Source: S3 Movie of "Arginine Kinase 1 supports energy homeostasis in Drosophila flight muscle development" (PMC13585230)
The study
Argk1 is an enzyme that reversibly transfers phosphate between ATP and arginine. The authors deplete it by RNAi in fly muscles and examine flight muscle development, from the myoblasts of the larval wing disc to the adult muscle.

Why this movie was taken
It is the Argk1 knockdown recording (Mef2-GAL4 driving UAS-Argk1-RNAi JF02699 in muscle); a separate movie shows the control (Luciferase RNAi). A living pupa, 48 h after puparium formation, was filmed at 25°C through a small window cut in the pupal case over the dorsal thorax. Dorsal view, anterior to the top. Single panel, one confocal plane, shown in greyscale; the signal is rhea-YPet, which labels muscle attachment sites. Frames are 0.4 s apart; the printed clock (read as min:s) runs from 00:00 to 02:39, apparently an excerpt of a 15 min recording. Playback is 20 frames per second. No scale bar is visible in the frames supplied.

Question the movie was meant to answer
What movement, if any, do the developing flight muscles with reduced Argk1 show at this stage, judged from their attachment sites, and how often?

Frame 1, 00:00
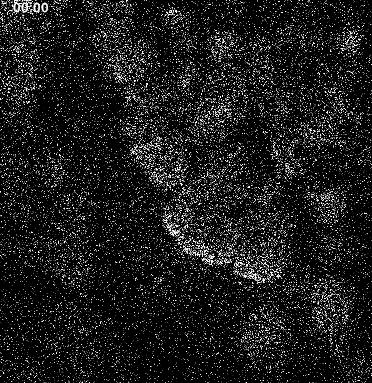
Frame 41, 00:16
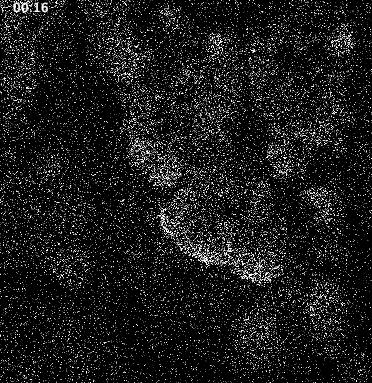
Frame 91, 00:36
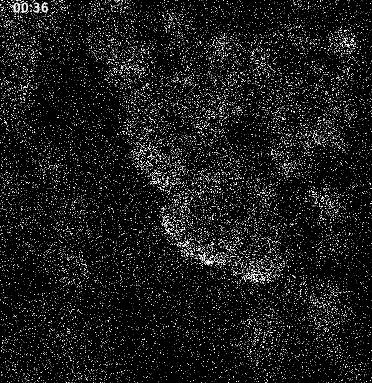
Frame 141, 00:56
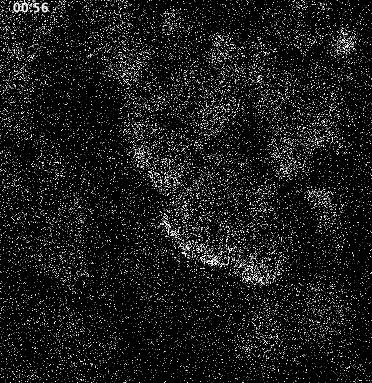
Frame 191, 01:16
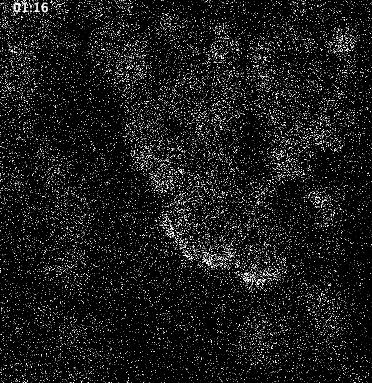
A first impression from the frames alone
Attachments are present, but the large posterior pulls seen in the control are missing. In the sampled frames the border keeps its form and never jumps posteriorly. The earlier notes record four double twitches in the control over the same time, each of most of a patch width. Talin already marks an attachment border here, so the lack of movement probably lies in fibre activation, force or force transmission rather than in total loss of attachment. Low ATP buffering, weak calcium release and poor sarcomeres remain equal candidates. There is one pupa per genotype, and the two fields may not show equivalent fibres.

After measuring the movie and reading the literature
Flight muscles lacking Argk1 do not twitch
In this one recording the attachment border of an Argk1-depleted flight muscle makes none of the large twitches that a control muscle makes four times in the same 160 seconds, which is what the source paper itself reports.

What could not be tested comes first. Only one knockdown movie is supplied, it lasts 160 s, and no calcium, rescue or force measurement exists here. The cause is therefore inference, and my counts cover one pupa per genotype.

Developing fly flight muscles contract spontaneously in the pupa, most strongly at about 48 h (PMC6005683). A talin label at the fibre ends turns each contraction into a jump of the border. The first reader said the knockdown border never jumps posteriorly. Tracking confirms this.

The control border makes four double jumps: first peaks of 37, 33, 30 and 23 px, second peaks of 15, 16, 10 and 11 px, recurring every 46-48 s. Side nuclei move no more than about 4 px, so this is not a stage jump. The knockdown tip stays within -0.8 to +1.2 px along the same axis in all 400 frames. Axial shifts put into 50 knockdown frames were found in 49 of 50 at 2 px and in all at 3, 10 and 30 px, with none in unshifted frames.

Some results speak against complete stillness. Lateral shifts of 2-3 px occur at frames 41, 180-181 and 359, and weaker ones at 118 and 260. They are uneven, from 0.7 px on the left to 3.9 px at the upper right, which argues for tissue deformation rather than stage jitter; but nuclei move as much as the tip and the mean axial shift is nil. Passive drag is my inference. The field also drifts slowly and unevenly, so a contraction lasting tens of seconds is not excluded.

The pair alone is weak evidence. At the paper's average of about one event per 5 min, a normal muscle would be silent for 160 s about 59% of the time, and the chosen control is unusually active. The group conclusion rests on the authors' 15 min videos of 15-16 muscles per genotype, which I could not count.

The result is the paper's own headline, citing this movie and mentioning 'very mild movements'. Fig 6, which plots it, could not be opened; I read its legend.

On cause, talin shows an attachment structure, not force transmission. The paper favours local ATP buffering, but measured ATP only at pharate stage and concedes a possible prior defect, which a reviewer raised. The nearest other result, salm RNAi, gives fewer twitches. The finding is real and already reported.

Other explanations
1. Quiet sample. At the paper's average of about one event per muscle per 5 min, 0.53 events are expected in 160 s, so a normal muscle would be silent about 59% of the time (Poisson, my inference). S2, at 4 events in 160 s (about 7.5 per 5 min), is far above that mean. For: this pair alone cannot exclude it. Against: the authors' 15 min counts. About 5% as explanation of the group result.

2. Movement missed by the tracker: rejected for fast axial shifts of 2 px or more (49/50 at 2 px, 150/150 at 3, 10 and 30 px). Slow contraction over tens of seconds would not be caught by this tracker; the 8-9 px posterior drift is slow and uneven. Against a fibre-specific pull: bottom-right nuclei drift as much (9.9 px).

3. Wrong plane or non-equivalent fibre: S3 drifts and dims, and the border looks different from S2. Not excluded for this movie, about 10%.

4. Dead pupa: against, brief tissue shifts continue to frame 359, and authors report live animals, most reaching pharate stage. About 2%.

5. Lateral shifts are weak twitches of this fibre: for, they are uneven across the field (0.7 to 3.9 px), so they are tissue deformation rather than simple stage jitter. Against, nuclei outside the tip move as much or more and mean tip dy is -0.04 px. About 10%; passive drag from another body movement is more likely.

6. Slack or uncoupled attachment hiding contraction: untested, about 5%.

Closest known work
Nearest: PMC13585230 (opened): same movie, same result, counted and interpreted. Left as new: only pixel sizes for the control twitches, a detection limit of about 2 px for the knockdown, and the size and times of small lateral shifts the paper mentions without numbers.

Nearest other paper: PMC6005683 (opened, passages): same Talin-YPet assay; wild-type twitches start at 30 h, peak at 48 h, gone by 72 h; salm RNAi fibres twitch less often, with no double twitches, at 48 h. Differs in gene, and contractions reduced rather than lost.

PMC11081514 (opened, passages): bru1 mutants twitch more strongly and more often at 48 h; opposite direction.

PMC5399620 (opened, passages): Ca2+-dependent twitching of pupal abdominal muscle; chemical block gives cross-striation defects; other muscle, no Argk1.

PMC13215054 (not opened, abstract only): ArgK1 knockdown in larval motor neurons; other cell type.

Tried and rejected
Patch displacement fields: search too short for the control, replaced by long-range tip tracking. An earlier tracking script returned nothing. Tracker insensitivity to fast shifts: rejected. Pure stage jitter for the lateral shifts: disfavoured, since they are uneven (left background -0.7, upper-right nucleus -3.9 px); this corrects a 'whole-field, rigid-like' reading in my first draft. Fibre twitch for these shifts: disfavoured, no mean axial component. Drift and dimming hiding twitches: rejected, injections spread over frames 1-393 were recovered.

